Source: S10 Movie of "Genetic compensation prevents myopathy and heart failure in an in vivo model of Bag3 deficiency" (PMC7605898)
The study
The authors study Bag3, a co-chaperone whose mutations are linked to human heart and skeletal muscle disease, in zebrafish embryos. They compare two ways of removing it: a CRISPR/Cas9 mutant line (19-nucleotide deletion in exon 2, causing a frameshift and premature stop codon) and a morpholino (MO-bag3) against the splice donor site of exon 2, injected at the one-cell stage.

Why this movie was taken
It belongs to a test of morpholino specificity, in which the same MO-bag3 is injected into homozygous bag3 mutants and into their heterozygous and wild-type clutchmates. This file shows the heart region of a live homozygous bag3-/- embryo injected with MO-bag3. It is a single transmitted-light view with no fluorescent marker; brightness and colour do not report any molecule. The paper's heart measurements were made at 72 hours post fertilization, probably the stage here, but the caption does not say. No labels, clock or scale bar are visible in the frames supplied; frame interval and scale are unknown, and many frames are repeats.

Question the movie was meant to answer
How does the heart move and contract in a bag3 mutant embryo that has also received the bag3 morpholino?

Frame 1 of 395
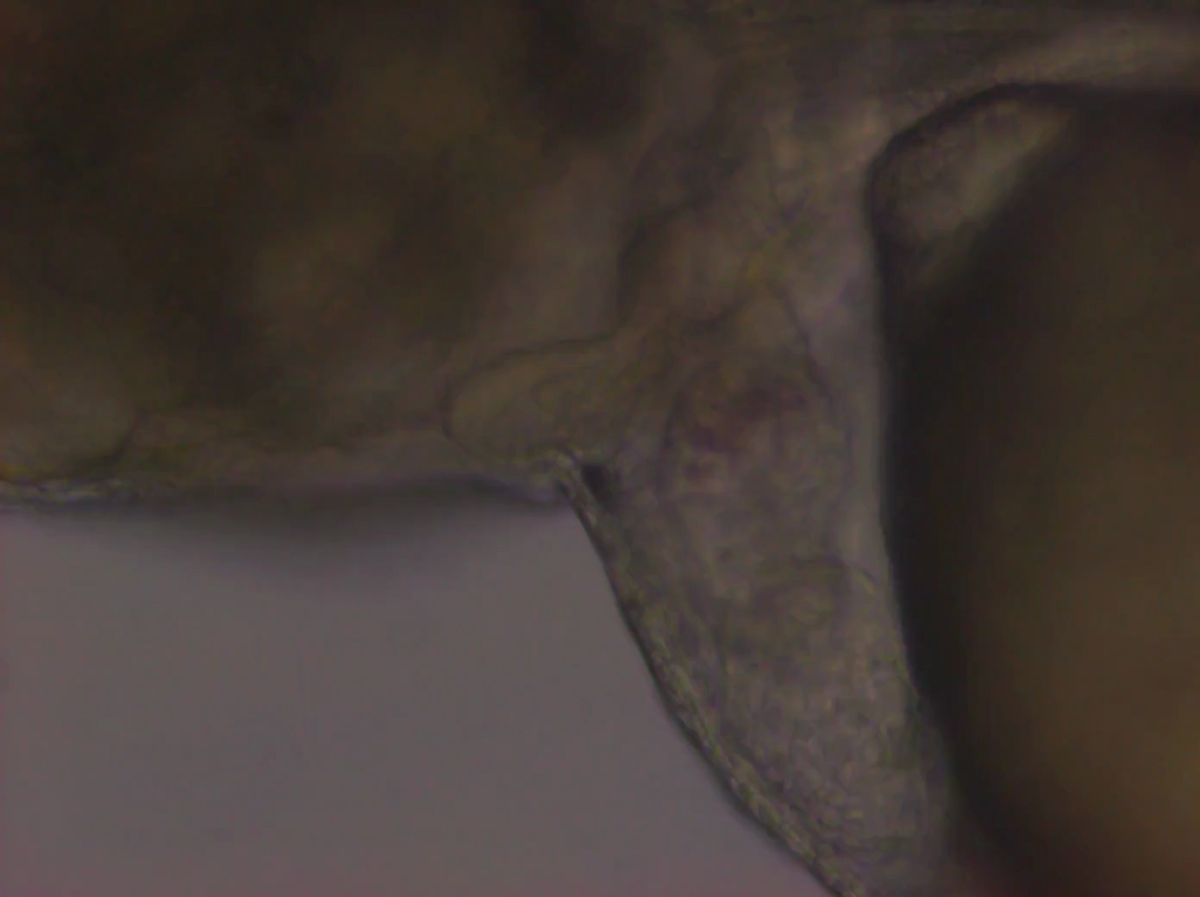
The two-chambered embryonic heart lies in the pericardial cavity between the lower jaw and the large, opaque yolk, beneath a thin body wall. Normally, venous blood enters the atrium, whose contraction fills the ventricle, and the ventricle then ejects it through the outflow tract to the gill arches and body, with valve tissue limiting backflow. In other work, Bag3 partners with Hsp70-family and small heat-shock proteins to clear mechanically damaged proteins, such as filamin, at muscle Z-discs, so its loss could weaken cardiomyocytes that stretch and shorten with every beat.

This embryo tests whether the morpholino acts through bag3. If the mutation already removes functional Bag3, a specific morpholino should add little, whereas off-target toxicity should still harm the heart.

A reddish patch within a rounded outline behind the jaw is probably blood pooled in a chamber, most likely the ventricle; the granular tissue farther ventrally could be atrium or overlying body wall, so I can't yet assign it. The pericardial wall runs close to the heart, with no obvious ballooning that would suggest severe oedema and failing circulation, although its ventral end is out of view. A single frame can't show the beat or its phase; wall motion must reveal those.

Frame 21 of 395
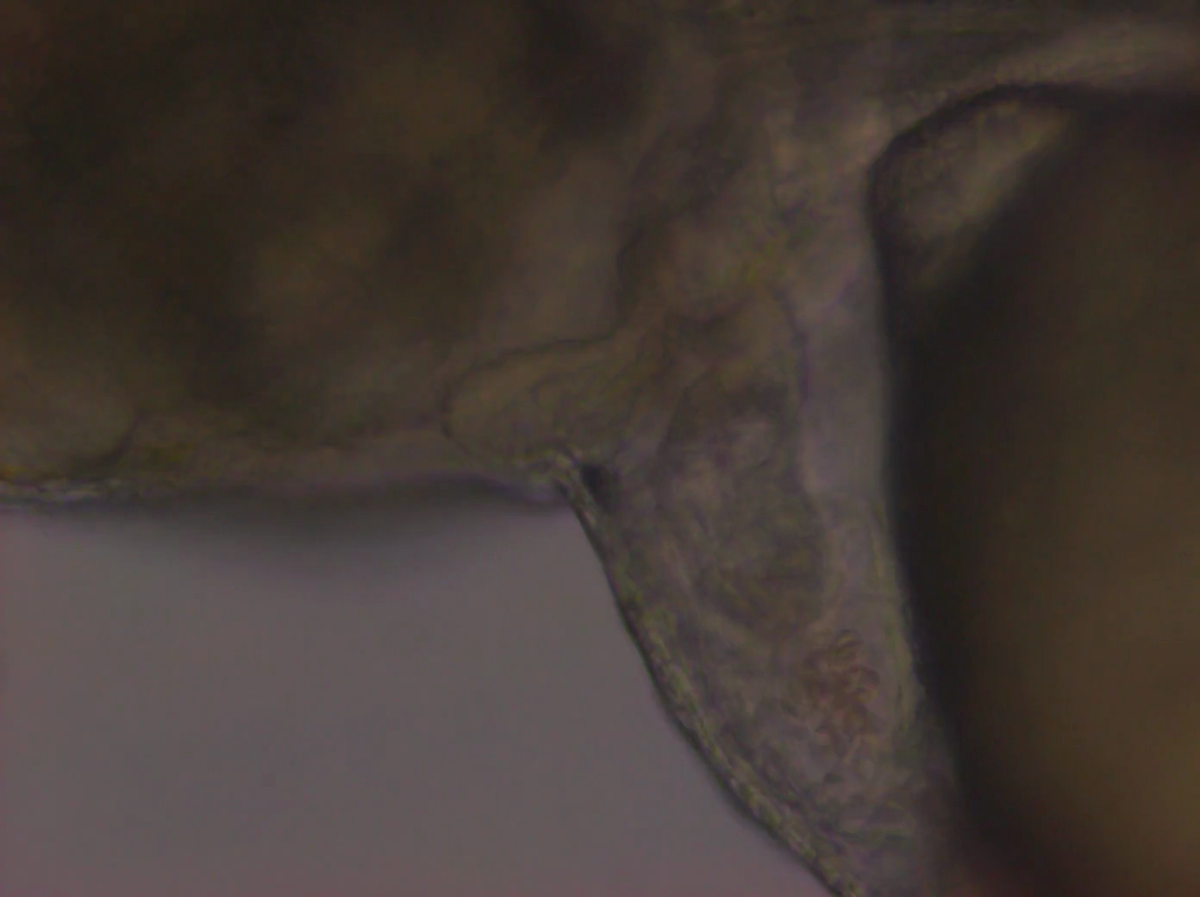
The heart is beating: the ventricle appears to pass into contraction while the atrium fills from the venous side. Behind the jaw, the chamber I take as the ventricle narrows, its dark blood patch fades, and its yolk-facing wall draws away from the yolk, widening the clear pericardial space. Meanwhile red cells, barely visible at first, appear at the ventral end beside the yolk, then gather closer to the ventricle. The outer pericardial wall stays put, so this is chamber motion rather than embryo drift.

This sequence supports placing the atrium or its inflow ventrally, where blood returning over the yolk normally enters. Relaxing atrial muscle, perhaps stretched by the ventricle's shortening, probably lets these cells in. Some backflow from the ventricle remains possible, because the valve and outflow tract cannot be followed.

Cardiomyocytes lacking normal Bag3 can therefore still move their chamber walls and blood, but one partial cycle cannot show whether contraction is weakened.

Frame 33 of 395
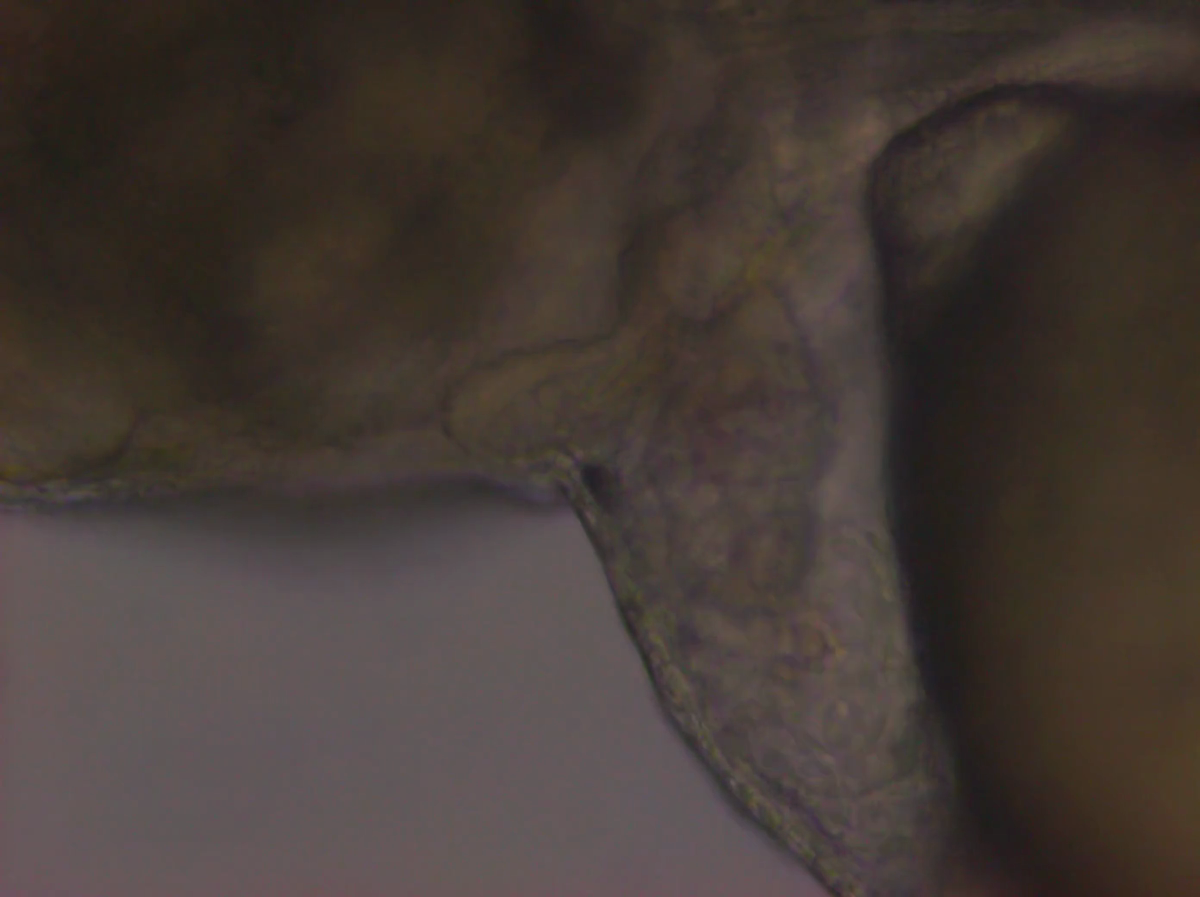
The heart has moved on to the complementary half of the beat: the atrium contracts and empties while the ventricle relaxes and fills. The red-cell cluster holds its place next to the yolk through most of the interval, then rapidly thins to a few cells just below the ventricle. Over the same step, the ventricle regains a diffuse reddish tint and its yolk-facing wall bulges back toward the yolk, narrowing the clear pericardial space.

This exchange strengthens the assignment of the ventral chamber as atrium and suggests that the remaining cells lie near the atrioventricular canal. Atrial shortening probably pushes blood through that canal into the relaxing ventricle, although some could also slip back toward the veins, out of view.

Atrial and ventricular cardiomyocytes therefore still alternate in this mutant, implying that excitation passes between the chambers in order. The apparent pause before emptying may reflect repeated frames, so it is not evidence of slow conduction.

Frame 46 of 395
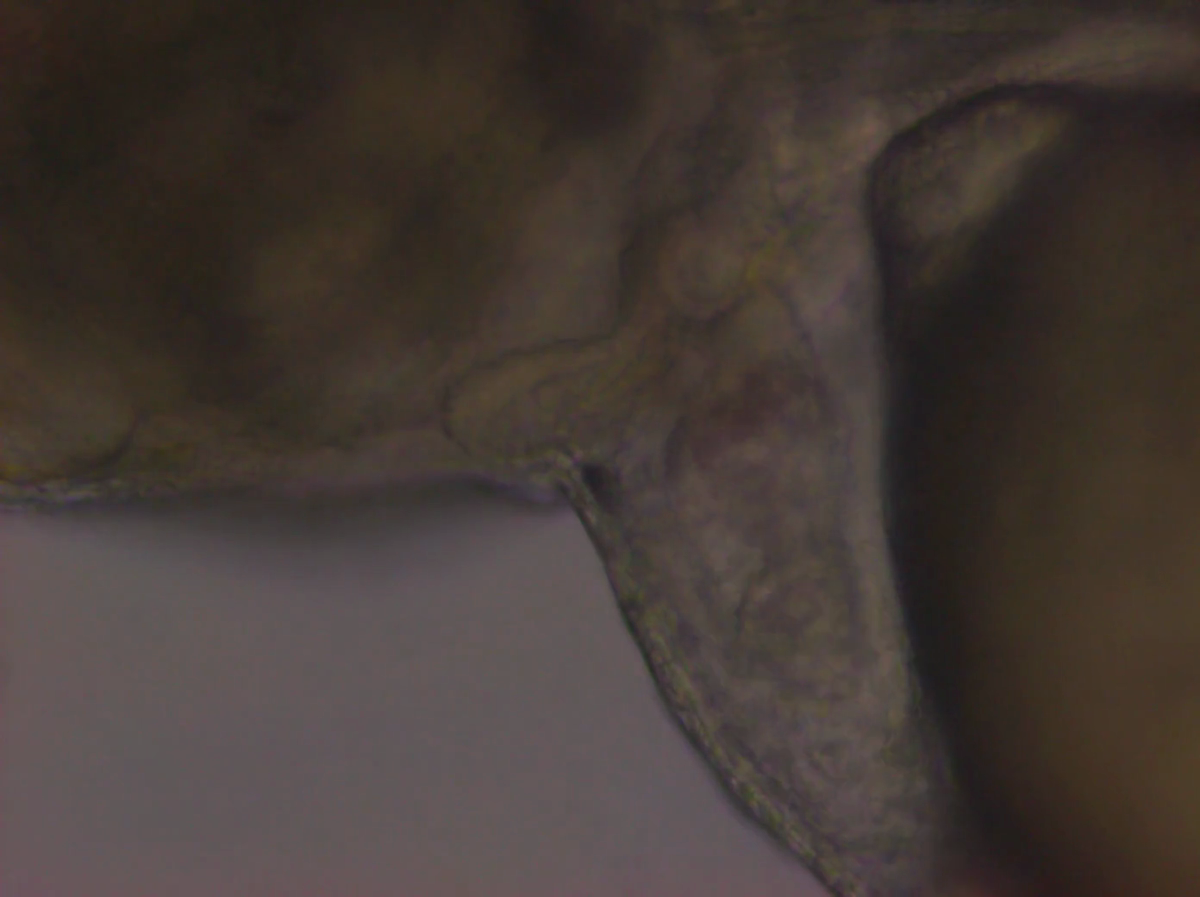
The ventricle goes on filling and approaches its fullest state, the end of diastole. The few red cells that lay just below it disappear, while the diffuse tint inside gathers into a denser blood patch near its jaw-side end. The heart's outline extends ventrally and toward the yolk, narrowing the clear pericardial space. This happens in two steps separated by apparently repeated frames, so their spacing says nothing about filling speed.

The loss of the cells together with the darker patch favours forward flow through the atrioventricular canal over backflow to the veins. The relaxed ventricular wall probably yields as the last atrial blood arrives. The newly extended ventral part holds little visible blood, so it may be ventricular apex or atrium beginning to relax.

The compact patch recalls the first frame, so the heart has probably completed about one cycle. The mutant ventricle can therefore relax and refill, though how much it ejects remains unmeasured.

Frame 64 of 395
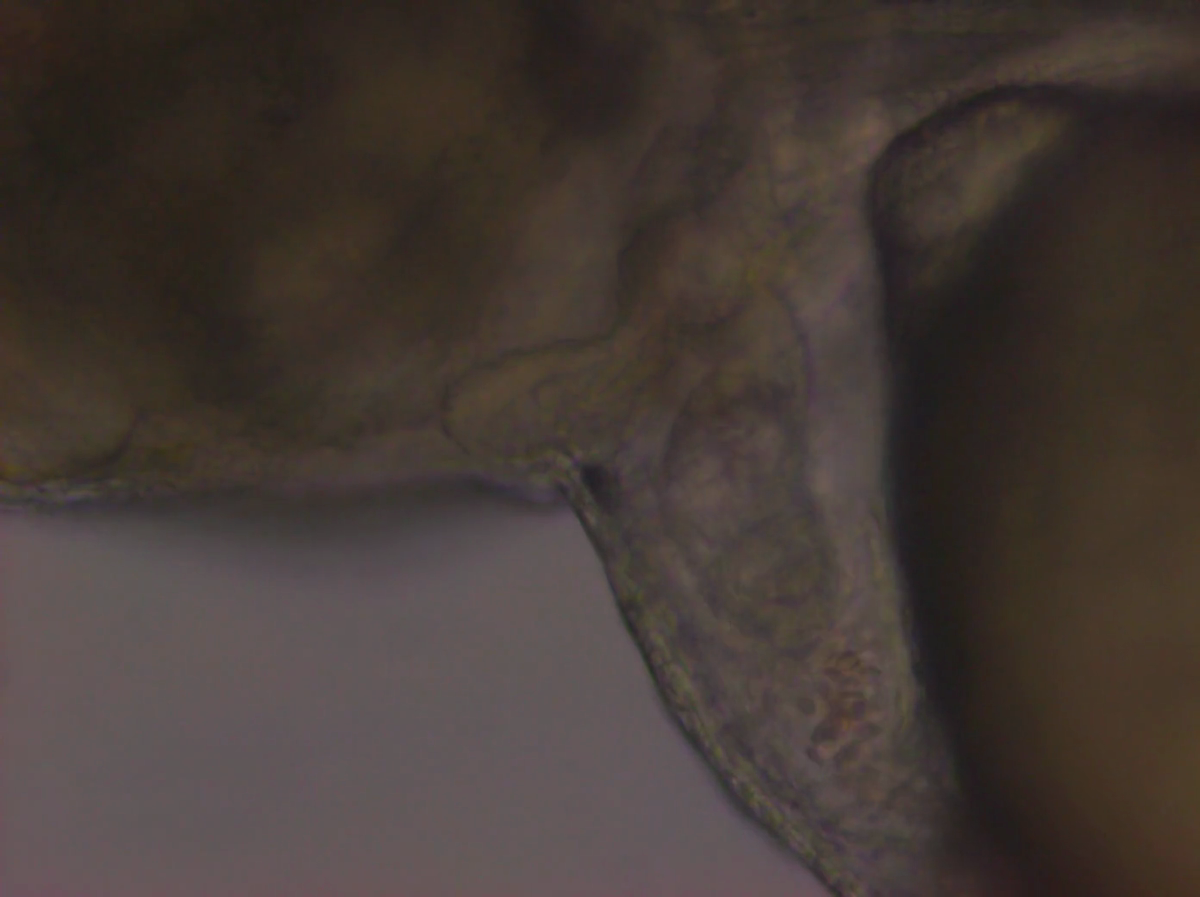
The heart enters a second ventricular systole: the ventricle contracts and its blood patch shrinks toward the jaw-side end and fades, while the atrial side refills. The yolk-facing wall withdraws and clear pericardial space reopens. In the same step a few red cells appear between the ventricle's ventral end and the yolk, then gather into a dense cluster while the ventricle is still narrowing and shortening.

The contracting ventricle now shows a rounded ventral end just above those cells, so the ventral part that expanded earlier was probably ventricle rather than relaxing atrium. The last blood lingering toward the jaw fits ejection through an outflow tract there. The growing cluster fits venous return into a relaxing atrium, although leakage through the atrioventricular canal could produce the same timing.

Recurrence of the same sequence shows that the mutant's pacemaking and chamber-to-chamber conduction sustain an ordered beat. The ventricle visibly shortens, but it has not clearly reached its smallest state, and ejection strength still needs comparison with control hearts.

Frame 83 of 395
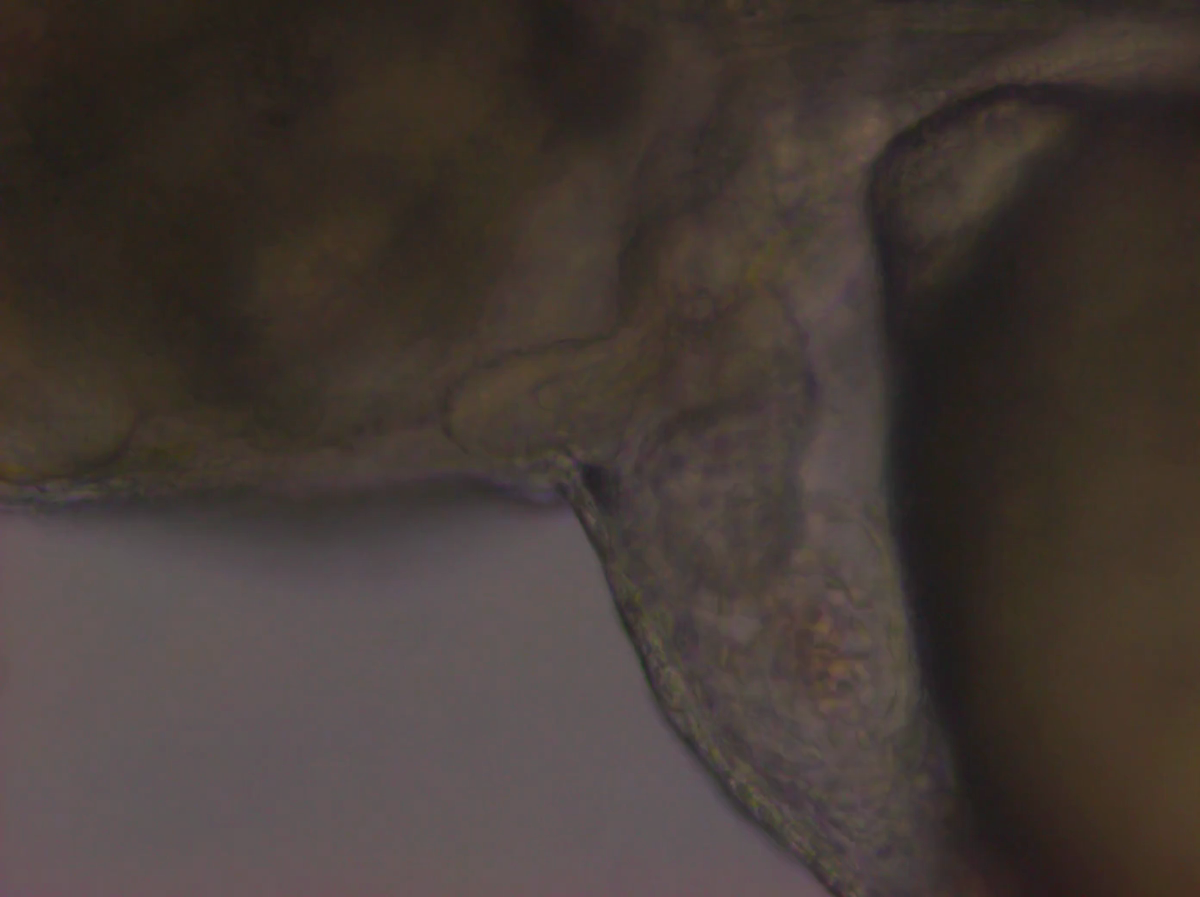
The ventricle completes its contraction while the atrium distends with returning blood. The ventricle's rounded ventral end retracts toward the jaw and its lower part draws away from the yolk, shortening into a rounder, almost bloodless chamber. As it withdraws, the red-cell cluster broadens and shifts into the vacated space, and a thin, curved outline becomes visible around its yolk-facing side.

That outline is probably the atrial wall, stretched by inflow, which strengthens the case that these cells lie inside the atrium. The shortening ventricle may help by pulling the atrioventricular junction toward the jaw, enlarging the atrium as it relaxes. The cluster loosens slightly at the end but does not empty, so I see no clear atrial contraction yet.

Near the jaw, the heart's yolk-facing edge bulges slightly: this could be outflow tissue receiving ejected blood, or the ventricle's upper part changing shape or starting to relax. The mutant ventricle thus shortens appreciably, but backflow into the atrium still can't be excluded.

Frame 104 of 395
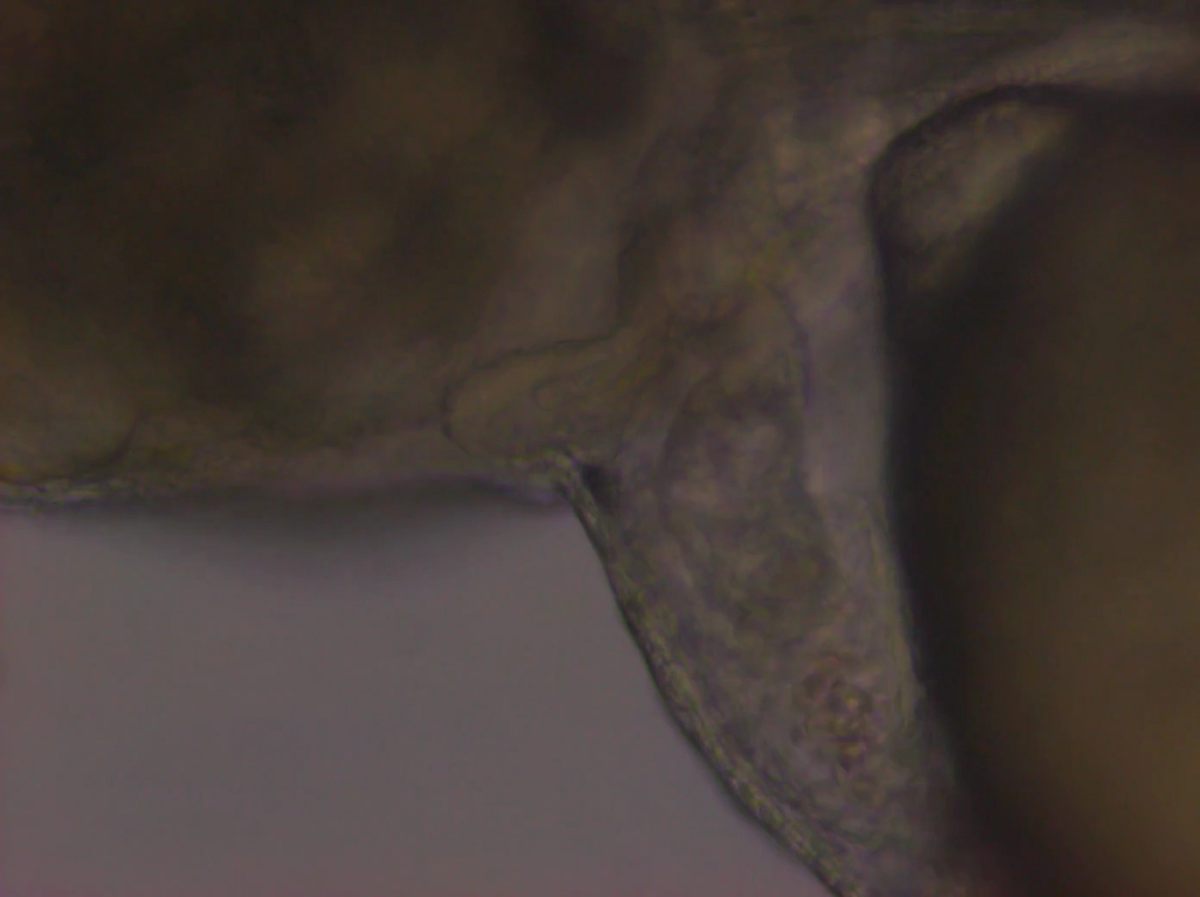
The heart runs through another full exchange: the atrium empties, the ventricle fills, and a new ventricular systole begins while the atrium refills. The distended atrium loses its red-cell cluster in one abrupt step, as the ventricle bulges toward the yolk and regains a diffuse blood tint. This confirms the atrial contraction I was waiting for. The slight bulge near the jaw noted earlier was therefore probably the ventricle starting to relax.

The ventricle then lengthens ventrally, and a few cells reappear beyond its ventral end before it has shortened much. Such early arrival favours venous return into a relaxing atrium over leakage driven by ventricular pressure, though slight backflow remains possible.

As systole proceeds, the ventricle's jaw-side part narrows sharply and loses its blood patch, while its ventral end lifts only partway and the atrial cluster thickens beneath it. Contraction is thus probably incomplete here compared with the previous systole's end. The repeated order shows that the mutant's alternating beat persists, but not its strength relative to controls.

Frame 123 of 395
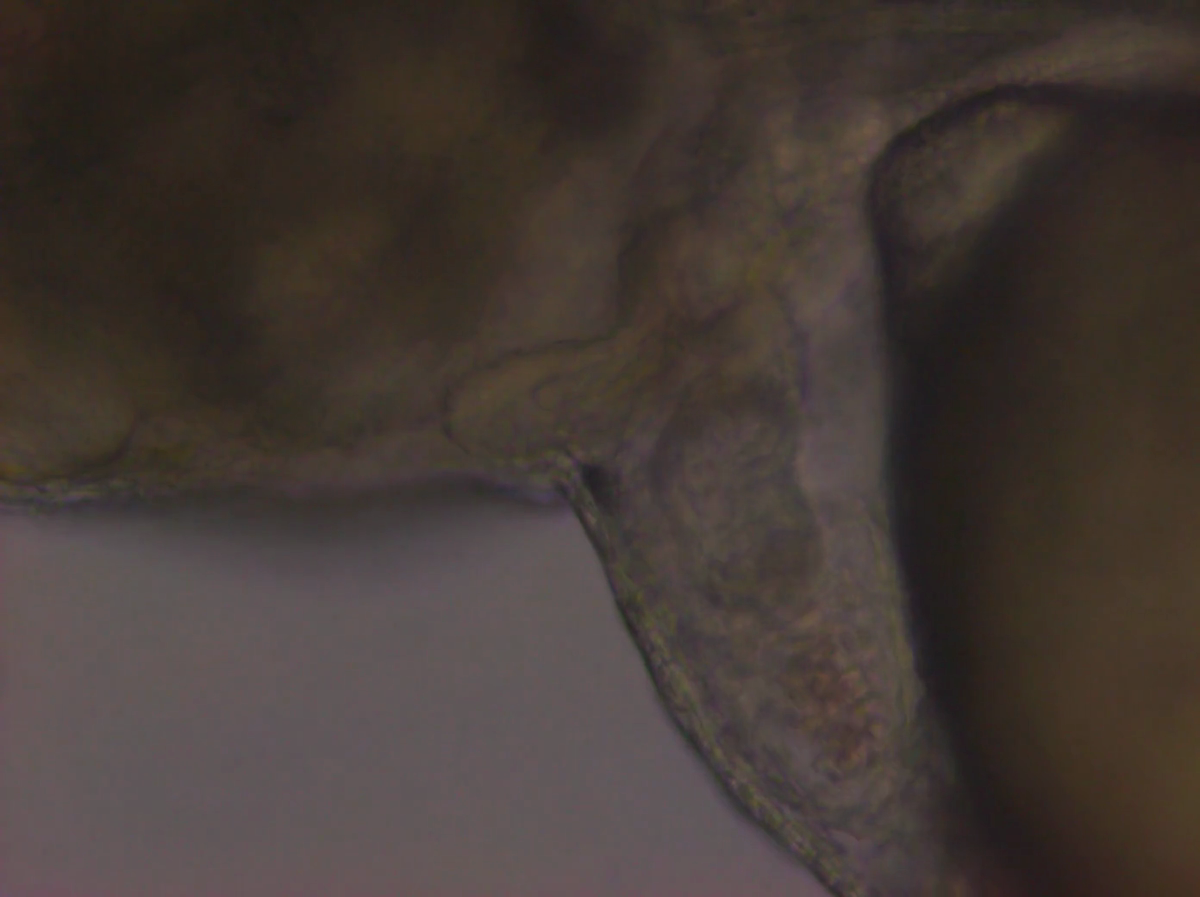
The ventricle carries on with the systole that was incomplete at the last note, while the atrium keeps filling. The ventricle's ventral end draws modestly toward the jaw and becomes a compact, darker, rounded cap, and the pale area inside the chamber loses its clear outline. Probably the myocardium is thickening as it shortens and closing down the lumen, though a wall moving through focus could look similar.

Beyond that cap, the loose red-cell cluster becomes denser and spreads upward toward the retreating ventricle. Venous blood is therefore probably still collecting in the relaxed atrium, helped by the space the ventricle gives up. No blood reappears within the ventricle, so atrial contraction has not yet begun to fill it. Leakage through the atrioventricular canal could still add some cells.

The change comes in two brief steps between apparently repeated frames, so the stillness at the end does not show a prolonged systole. This mutant ventricle repeatedly reaches a small, nearly bloodless state, arguing against gross contractile failure but not against a milder weakness.

